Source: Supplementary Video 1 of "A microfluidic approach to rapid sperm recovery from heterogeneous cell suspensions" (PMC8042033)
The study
The authors pump mixed suspensions of human cells through a rigid 3D-printed spiral microchannel (trapezoidal section, walls 30 and 90 µm high, 300 µm wide) with two outlets, called target and waste. They test whether inertial lift and Dean drag sort sperm from other cells by size, without relying on sperm motility.

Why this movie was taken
To show cells flowing at the outlet. The opening title card says the sample mimics a testicular biopsy; in the paper such a mix holds human sperm, red blood cells, white blood cells and epithelial cells (about 12-22 µm) in sperm rinse medium. The text also cites a video for washed semen spiked with white blood cells, so whether other samples appear is unsure. The view is unstained and greyscale, apparently brightfield; no marker identifies cell types. A single channel splits into two branches, unlabelled in the frames seen. Tested total flow rates were 1, 1.1 and 1.2 mL/min; the rate here, frame interval and scale are not given.

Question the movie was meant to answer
Where across the channel do the different cells travel, and which branch does each enter?

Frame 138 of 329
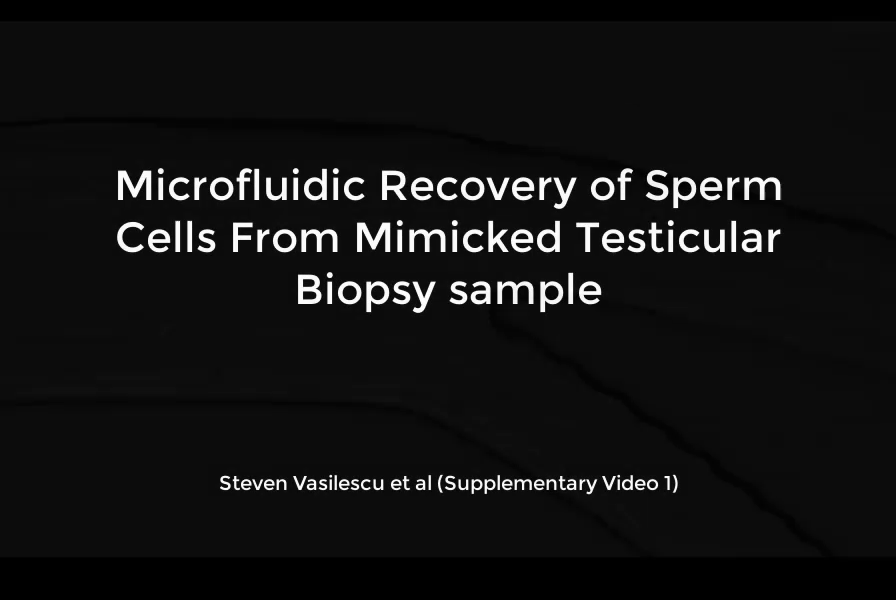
The system is a mixed human cell suspension, mimicking a testicular biopsy, carried through a spiral channel to a two-way split. Sperm have a compact head, roughly 3 by 5 µm, and a long thin flagellum; red cells are flexible discs about 8 µm across, white cells are rounder and mostly larger, and the epithelial cells here are about 12-22 µm. In tissue-derived samples sperm are often immature and barely motile, so selecting swimmers would lose many of them. Swimming should hardly matter here anyway: the tested flow rates imply a mean speed near 1 m/s, about ten thousand times a sperm's own speed.

In other spiral devices, inertial lift rises steeply with cell size and holds large cells near the inner wall, while Dean vortices sweep smaller cells outward. The movie tests whether sperm separate this way, although their elongated shape and the red cells' flexibility make their paths harder to predict.

The sorting state cannot be read yet. Behind the darkened title card, one channel widens and divides around a wedge, but no individual cell or stream can be made out, and nothing shows which branch is target or waste.

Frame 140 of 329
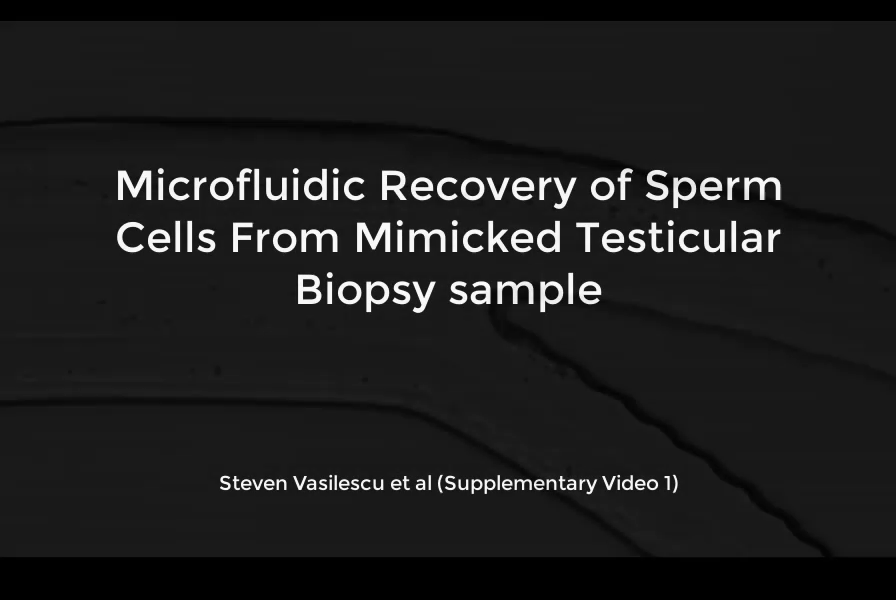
The suspension's sorting state is still hidden, and no change in cell behaviour is visible over this interval. As the title card's darkness lifts, scattered dark specks emerge in the single channel, some near one side wall, and a few in the branches. Their appearance reflects the lifting fade, not cells arriving.

At least two of the clearer specks, one near that side wall and one just past the split, hold their positions between the last two frames. Cells carried at about 1 m/s would cross a channel width in roughly 0.3 ms, so at ordinary frame rates they would smear into streaks or vanish. These specks are therefore probably adherent cells, debris or marks on the printed surface, though high-speed recording or a held frame could also freeze moving cells. Faint parallel lines continue outside the channel, so they are more likely printing texture than focused cell streams. Neither feature yet shows which cells enter which branch.

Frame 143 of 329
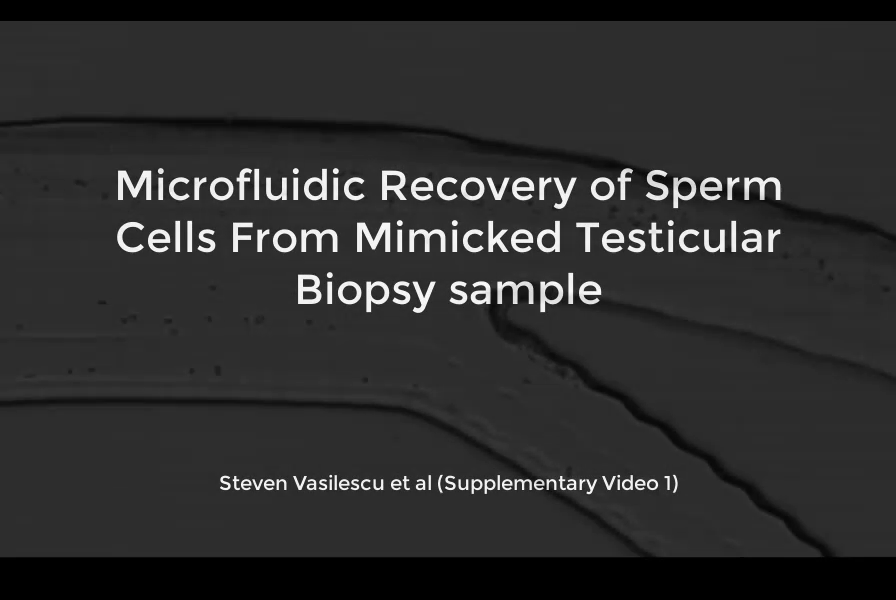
The cell suspension shows no measurable flow or sorting over this interval. More dark, compact specks are now resolvable, but those visible throughout keep their places, including ones in mid-channel and beside the wedge, so the fade is uncovering them rather than cells arriving.

The specks do have some order. In the single channel they lie mostly in a loose mid-channel band and a sparser row near the wall leading into the steeper branch, with a few near the opposite wall; others sit just inside the shallower branch. If these are cells frozen in a held frame, the bands could be early evidence of lateral focusing. That so many separate specks stay fixed together makes a held frame more plausible than my earlier note allowed, although adherent cells or surface marks would look the same. None shows a flagellum or a clear size class, so neither band can be called sperm or blood cells, and branch choice remains untested until specks move.

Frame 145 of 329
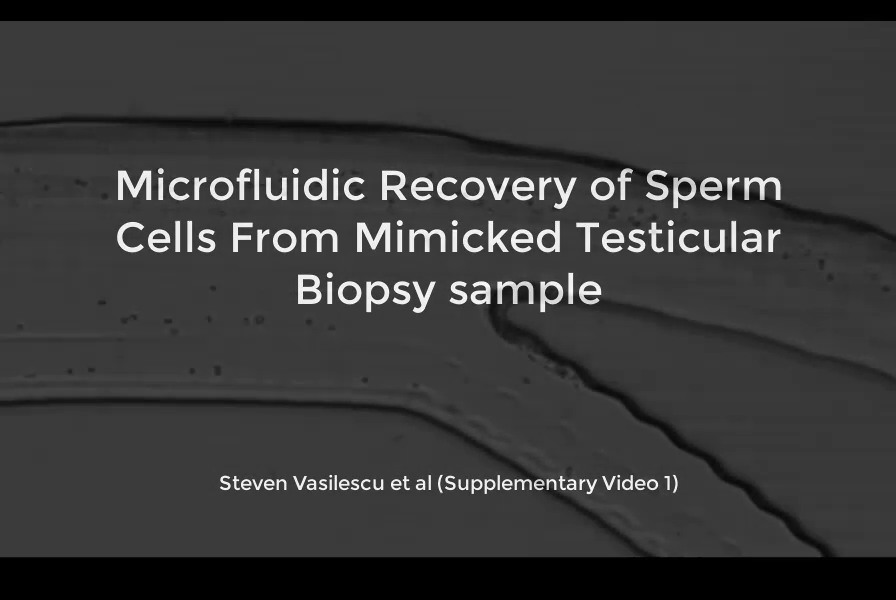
The suspension again shows no flow or sorting. Every speck that can be followed keeps its place while the fade lifts further, so no cell has yet been seen choosing a branch.

The clearer view does allow a rough size check. If the channel here is about 300 µm wide, the specks are several micrometres across, and more if it has already widened. That is within the range of blood cells, but blur and the unknown scale mean it cannot exclude sperm heads, debris or surface marks.

The arrangement also suggests a testable prediction. The specks near the wall leading into the shallower branch line up loosely with a small cluster just inside that branch, as cells sharing a streamline might. The mid-channel band approaches the split at about the level of the wedge tip or slightly to its steeper-branch side, so those cells, if they are cells, would probably enter the steeper branch. Only movement can test this.

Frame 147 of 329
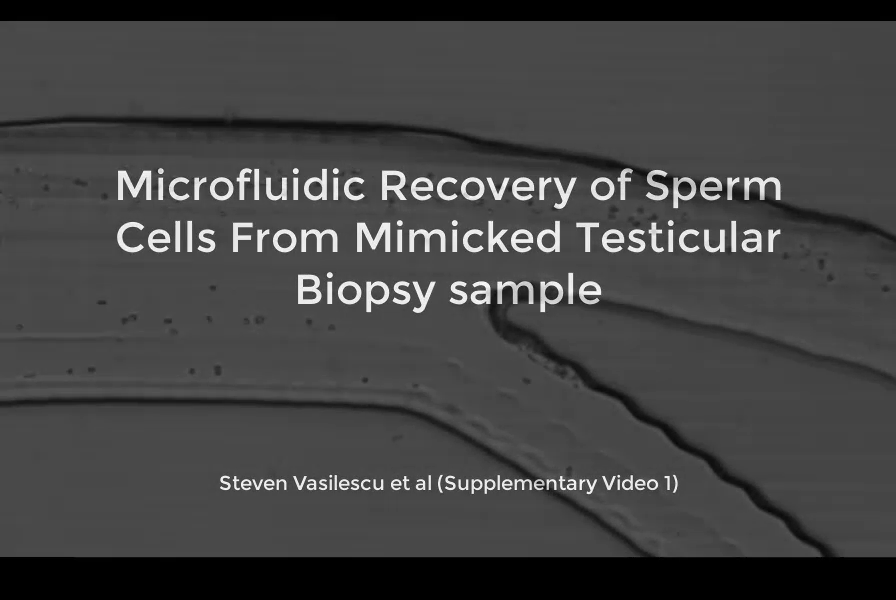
The cell suspension still shows no flow. Every speck that can be followed, in the single channel and in both branches, keeps its place as the fade lifts, so no cell has yet been seen entering a branch.

The cluster just inside the shallower branch now resolves into several separate compact bodies of similar size. That fits individual cells better than one clump of tissue, though it does not identify them. They look somewhat fainter and softer-edged than the specks in the mid-channel band. This could mean larger cells, but also cells at a different depth in a channel 30 to 90 µm high, so it is not evidence of size sorting.

Small grains also lie against the wedge's rough flank in the steeper branch. Flow is slow beside a wall and just behind a dividing tip, so cells or debris could lodge there. These grains are probably stuck or part of the printed surface, and should not be counted as cells sorted into that branch.

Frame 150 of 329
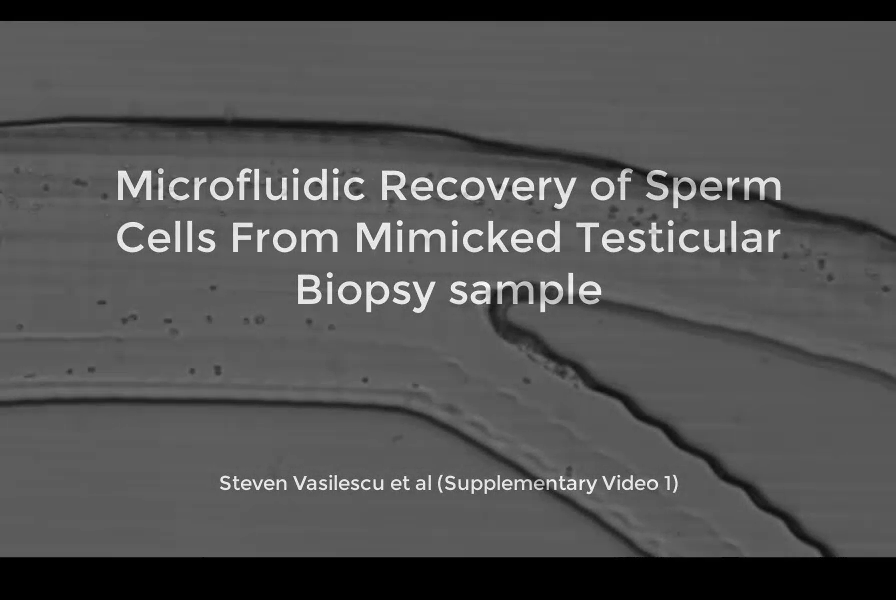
The suspension still shows no flow or sorting: in the single channel and both branches, every body that can be followed keeps its place through the interval while only the fade lifts.

The bodies' compact outlines narrow the explanations. At about 1 m/s a cell travels roughly 1 µm per microsecond, so its image stays sharp only with an exposure of a few microseconds. Even at 10,000 frames per second it would move about 100 µm between real frames. If these are flowing cells, the title must therefore lie over a held or extremely slowed frame. If the recording is live, they are stuck to the channel.

One body in the mid-channel band has a paler centre inside a dark rim. A rounded cell or a red cell's dimpled disc could look like this, but so could a defocused particle, so it does not identify the band. Branch choice remains untested.

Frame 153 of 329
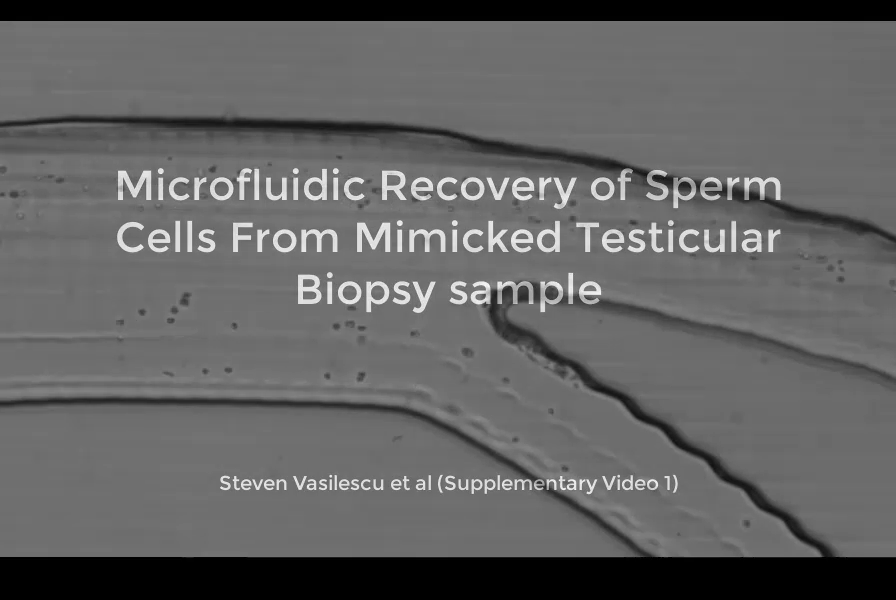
The suspension is now flowing: after one more held frame, the bodies advance toward the split in two successive steps. Those that move together are therefore suspended cells or cell-sized particles, so my adherent-cell and surface-mark alternatives fall away for them; the grains on the wedge's flank stay put and are probably stuck.

The row near the wall leading into the steeper branch keeps its spacing and advances about a quarter of the channel width per frame. The mid-channel band goes roughly one and a half times as far, as expected from wall drag and from slower flow where the channel is shallow, if this is the shallow side. At the tested flow rates, such steps imply recording at several thousand frames per second.

Mid-channel bodies at the wedge-tip level now appear to curve into the steeper branch, supporting my prediction, and wall-row bodies enter it too. The group along the opposite side continues toward the shallower branch, with no crossing seen between groups. This shows lateral segregation, but cell types remain unidentified.

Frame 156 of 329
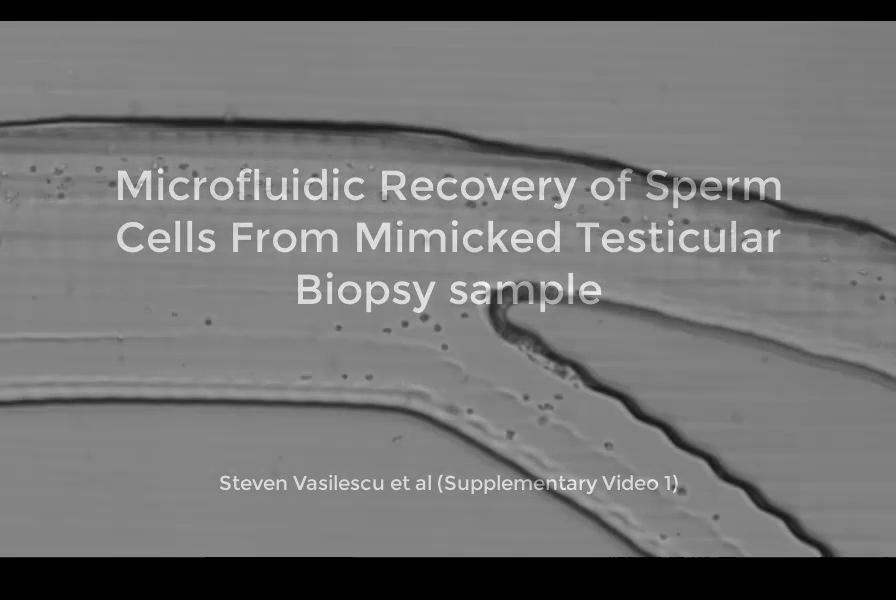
The suspended cells keep being carried into the split in separate lanes, then stop together between the last two frames. Because every body halts at once, that pause is probably a repeated video frame rather than pulsing flow.

Before it, the row beside the wall advances at its earlier, slower pace, and its leading bodies round the corner into the steeper branch. A faster cluster swings past the wedge tip and reaches the same branch, so two lanes of unequal speed share one outlet. New bodies from the faster lane are gathering just upstream of the tip and already bending that way.

I called this lane mid-channel, but it lies roughly two-thirds to three-quarters of the way across. The true middle carries few visible cells, separating it from the group feeding the shallower branch. That gap suggests focusing happened upstream in the spiral, leaving the split simply to partition the lanes. Both groups contain compact bodies without resolvable flagella, so cell type and any size sorting remain unproven.

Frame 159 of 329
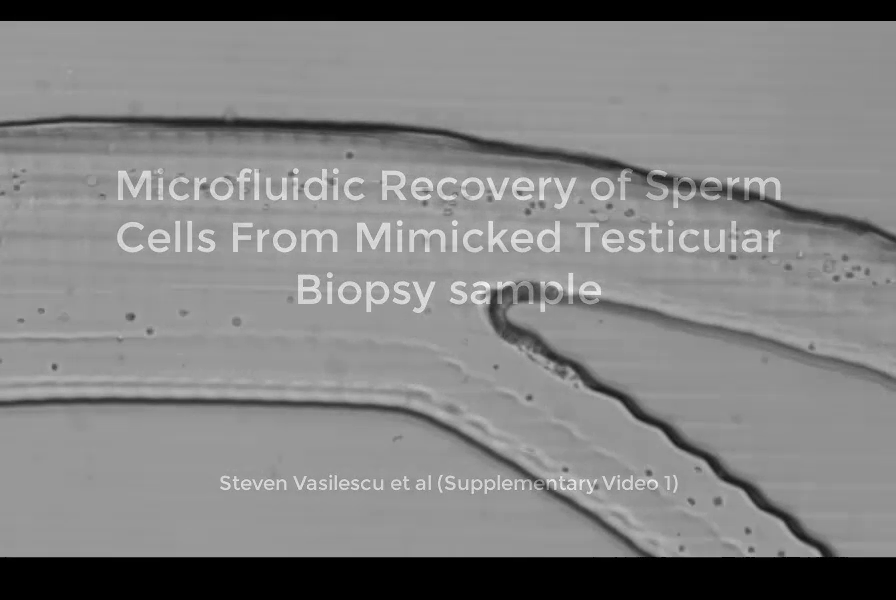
The suspended cells flow steadily again, and the lane beside the true middle completes its exit: the cluster that had gathered upstream of the wedge tip swings into the steeper branch and travels down it. Two later bodies follow the same curve, with no cell from this lane seen crossing to the other branch. New arrivals step forward by roughly 0.4 of a channel width per frame. Motion at every step supports reading the earlier halt as a repeated frame.

One dark body instead slides along the wedge's opposite flank, into the shallower branch. It probably travelled close to the dividing streamline, where a small lateral difference decides the exit, though its approach was not seen. The sparse middle is therefore not completely empty.

The group farther from the steeper branch keeps feeding the shallower one. It mixes dark compact bodies with paler, ring-like ones. Cell type or depth could explain that mixture, so segregation is clear but its size basis is not.

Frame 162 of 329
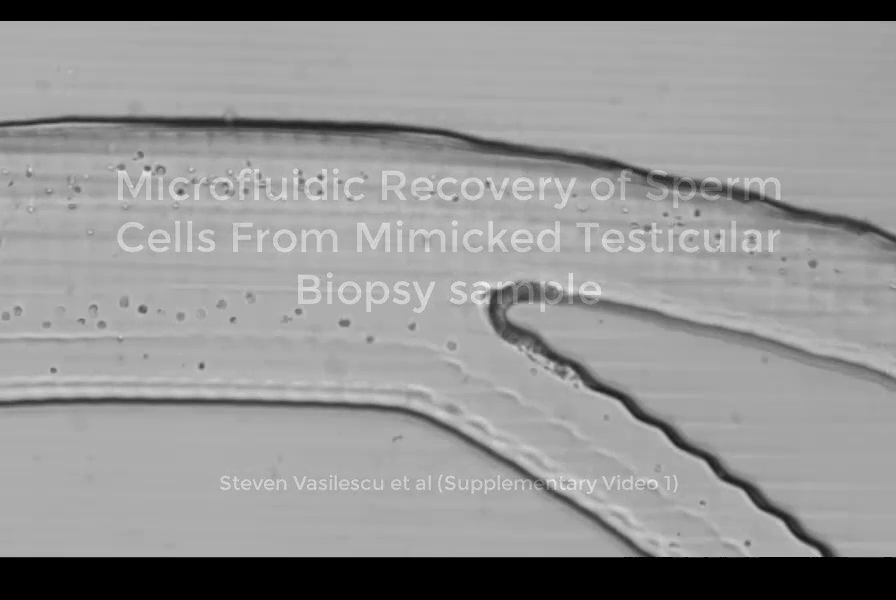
A denser pulse of suspended cells now reaches the lane feeding the steeper branch, where only a few bodies preceded it. The opposite group, as far as the fading title lets it be counted, shows no matching rise, so the pulse belongs mainly to one lane. Uneven supply, through clumping or settling of larger cells before the spiral, could produce that. Even at this density the middle stays nearly empty, which supports focusing upstream.

The faster lane still advances about 0.4 of a channel width per step and the wall row about a quarter. The fast lane's leader bends toward the steeper branch without yet entering it. Everything then halts in the last step, again probably a repeated frame.

This lane's bodies look rounder and somewhat larger than most in the opposite group, which mixes small dark and paler bodies. That weakens my earlier hint of larger cells in the shallower branch, and would fit larger white or epithelial cells held nearer the inner wall, if this is that side. Focus depth could also contribute, and no sperm can be identified.

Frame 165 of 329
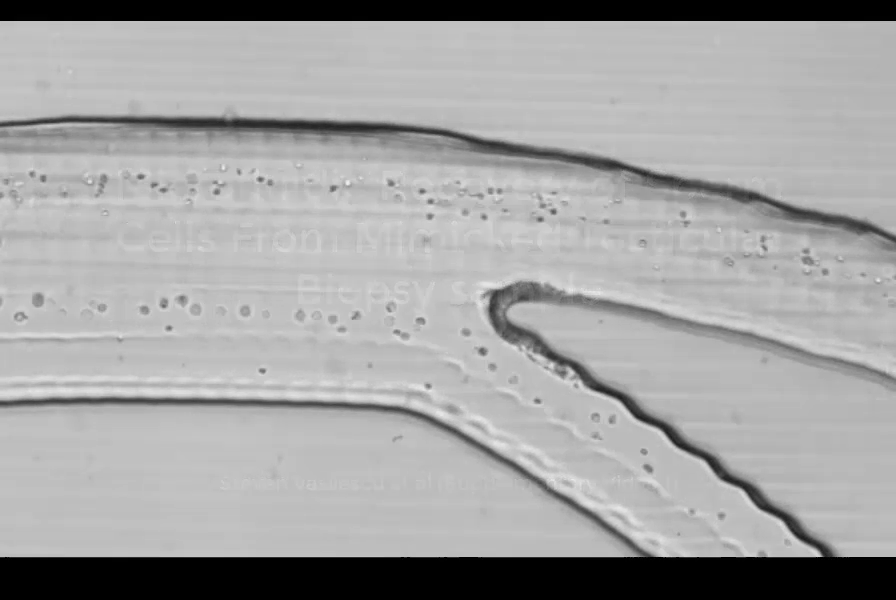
The pulse of suspended cells in the fast lane now turns at the split without visible mixing. Its leaders swing around the wedge tip and spread down the steeper branch, while the opposite group keeps pouring into the shallower one. Motion continues through every step at the earlier speeds, so the flow is steady, and even this crowding leaves the middle nearly empty.

The size contrast is clearer. Behind the leaders, the fast lane brings rounded, often pale bodies mostly about 10-13 µm wide, with one near 16 µm, if the channel is near 300 µm wide here. White cells or small epithelial cells would be that large. Dark bodies in the opposite group measure about 9 µm, and blur probably enlarges the smallest; they could include red cells and sperm heads, but no flagellum shows. This favours inertial sorting by size, making the shallower branch the probable target outlet. Separation is imperfect, because small dark bodies also travel in the fast lane and the wall row, both feeding the steeper branch.

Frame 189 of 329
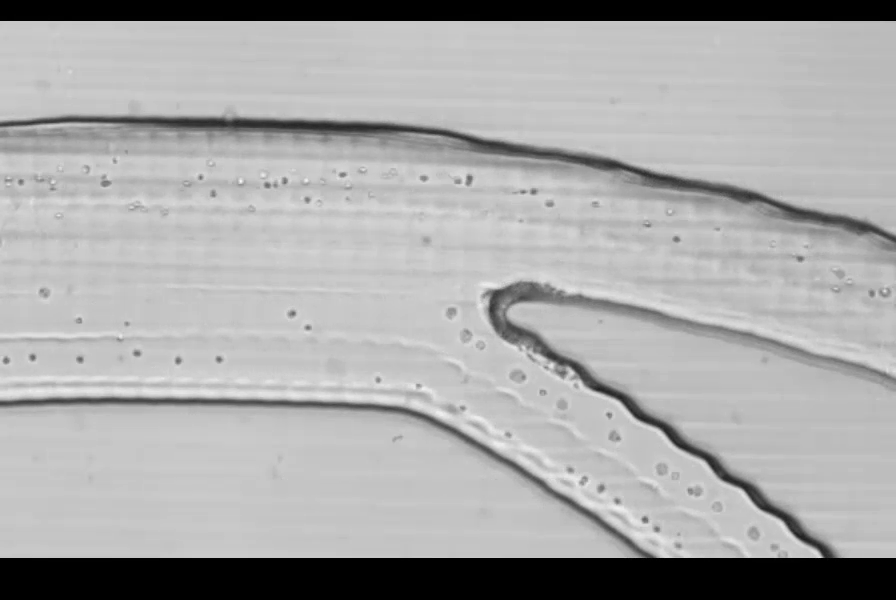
The suspension keeps its lanes as cell supply rises and falls, so lane position probably reflects steady hydrodynamic forces rather than crowding. The dense batch, with cells up to about 18 µm wide if the channel is near 300 µm, clears into the steeper branch. The fast lane almost empties, then a sparser group follows the same curve, its largest bodies about 15-17 µm, within the epithelial range. No body that large is seen entering the shallower branch, which strengthens the size-sorting reading. Small ones do: around frames 181-185 a cell about 10 µm wide approaches near mid-channel, passes just beyond the wedge tip and runs down its flank into that branch. Since the outer contour bends toward the steeper branch, that side is probably the spiral's inner wall, where inertial lift would hold large cells.

The wall row is a separate population: a train of small, uniform dark cells, plausibly red cells or small white cells, rounds the corner and stays along the branch's outer wall while large cells keep to the wedge side. A second train follows. These small cells share the large cells' outlet without mixing, so some small cells escape the shallower branch. Sperm remain unidentified.

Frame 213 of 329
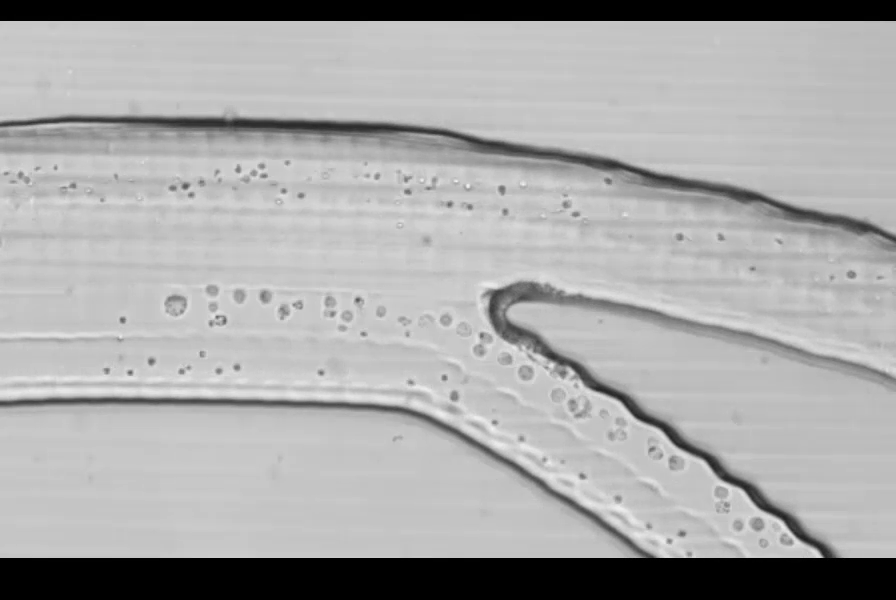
A pulse of large cells now tests the sorting most strongly. After a sparse start, the fast lane fills with a near single-file train of large, rounded, often mottled cells, which swings around the wedge tip into the steeper branch. Most of the larger ones measure about 13-19 µm and the largest nearly 25 µm if the channel is near 300 µm wide, so they are probably epithelial or large white cells. In other inertial devices, strong lift and flow disturbances between neighbours similarly align and space cells.

The train keeps a clear boundary facing the nearly empty middle, while the opposite group continues toward the shallower branch and stays mostly small, apart from one larger mottled body, perhaps a clump. Before the train is dense, however, a pale mottled cell of intermediate size travels near the true middle at higher speed, passes over the wedge tip and enters the shallower branch (196-199). Exit is therefore set by lateral position, and a cell short of its lane is lost to the other outlet.

The small wall-row cells travel closer to the presumed inner wall than the large ones. Sorting is therefore not a simple size gradient: large cells probably feel stronger wall repulsion, or fit poorly where the channel is shallow. No sperm can be identified.

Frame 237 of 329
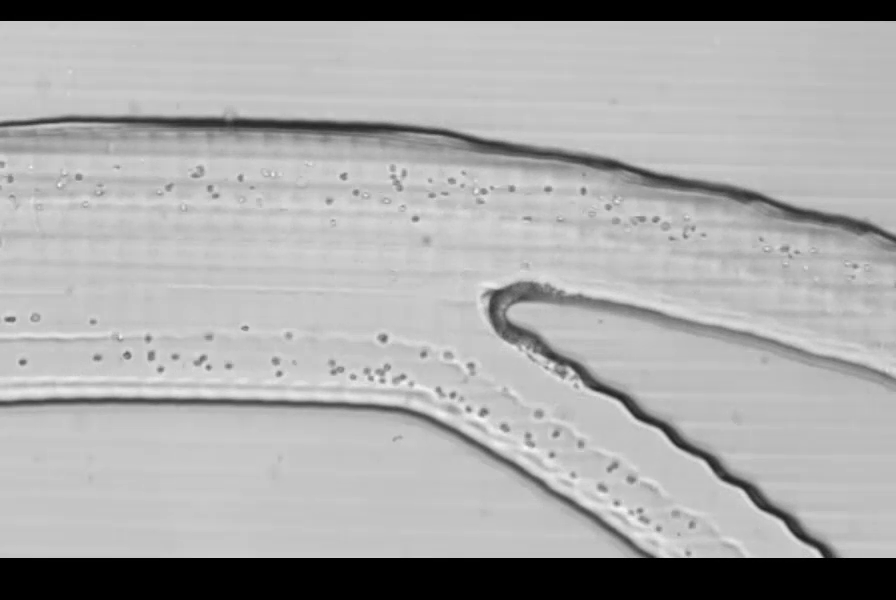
The suspension changes composition while its lanes persist. The train of large cells clears down the steeper branch and leaves the fast lane almost empty. A dense run of small, uniform dark cells then arrives beside the presumed inner wall, joined by a looser second row slightly farther out. If the channel is near 300 µm wide, most are about 8-11 µm, so they are plausibly red cells with some small white cells. Both rows enter the steeper branch on its outer side, leaving the wedge side that carried the large cells nearly clear.

Large cells led and small ones followed, perhaps in part because the fast lane moves about 1.6 times as quickly, so one mixed batch would spread out on its way; uneven supply could do the same.

The small rows look hydrodynamically focused; if the shallower branch is target, they are being removed. The opposite group continues unchanged, small and mixed, but no sperm can be identified.

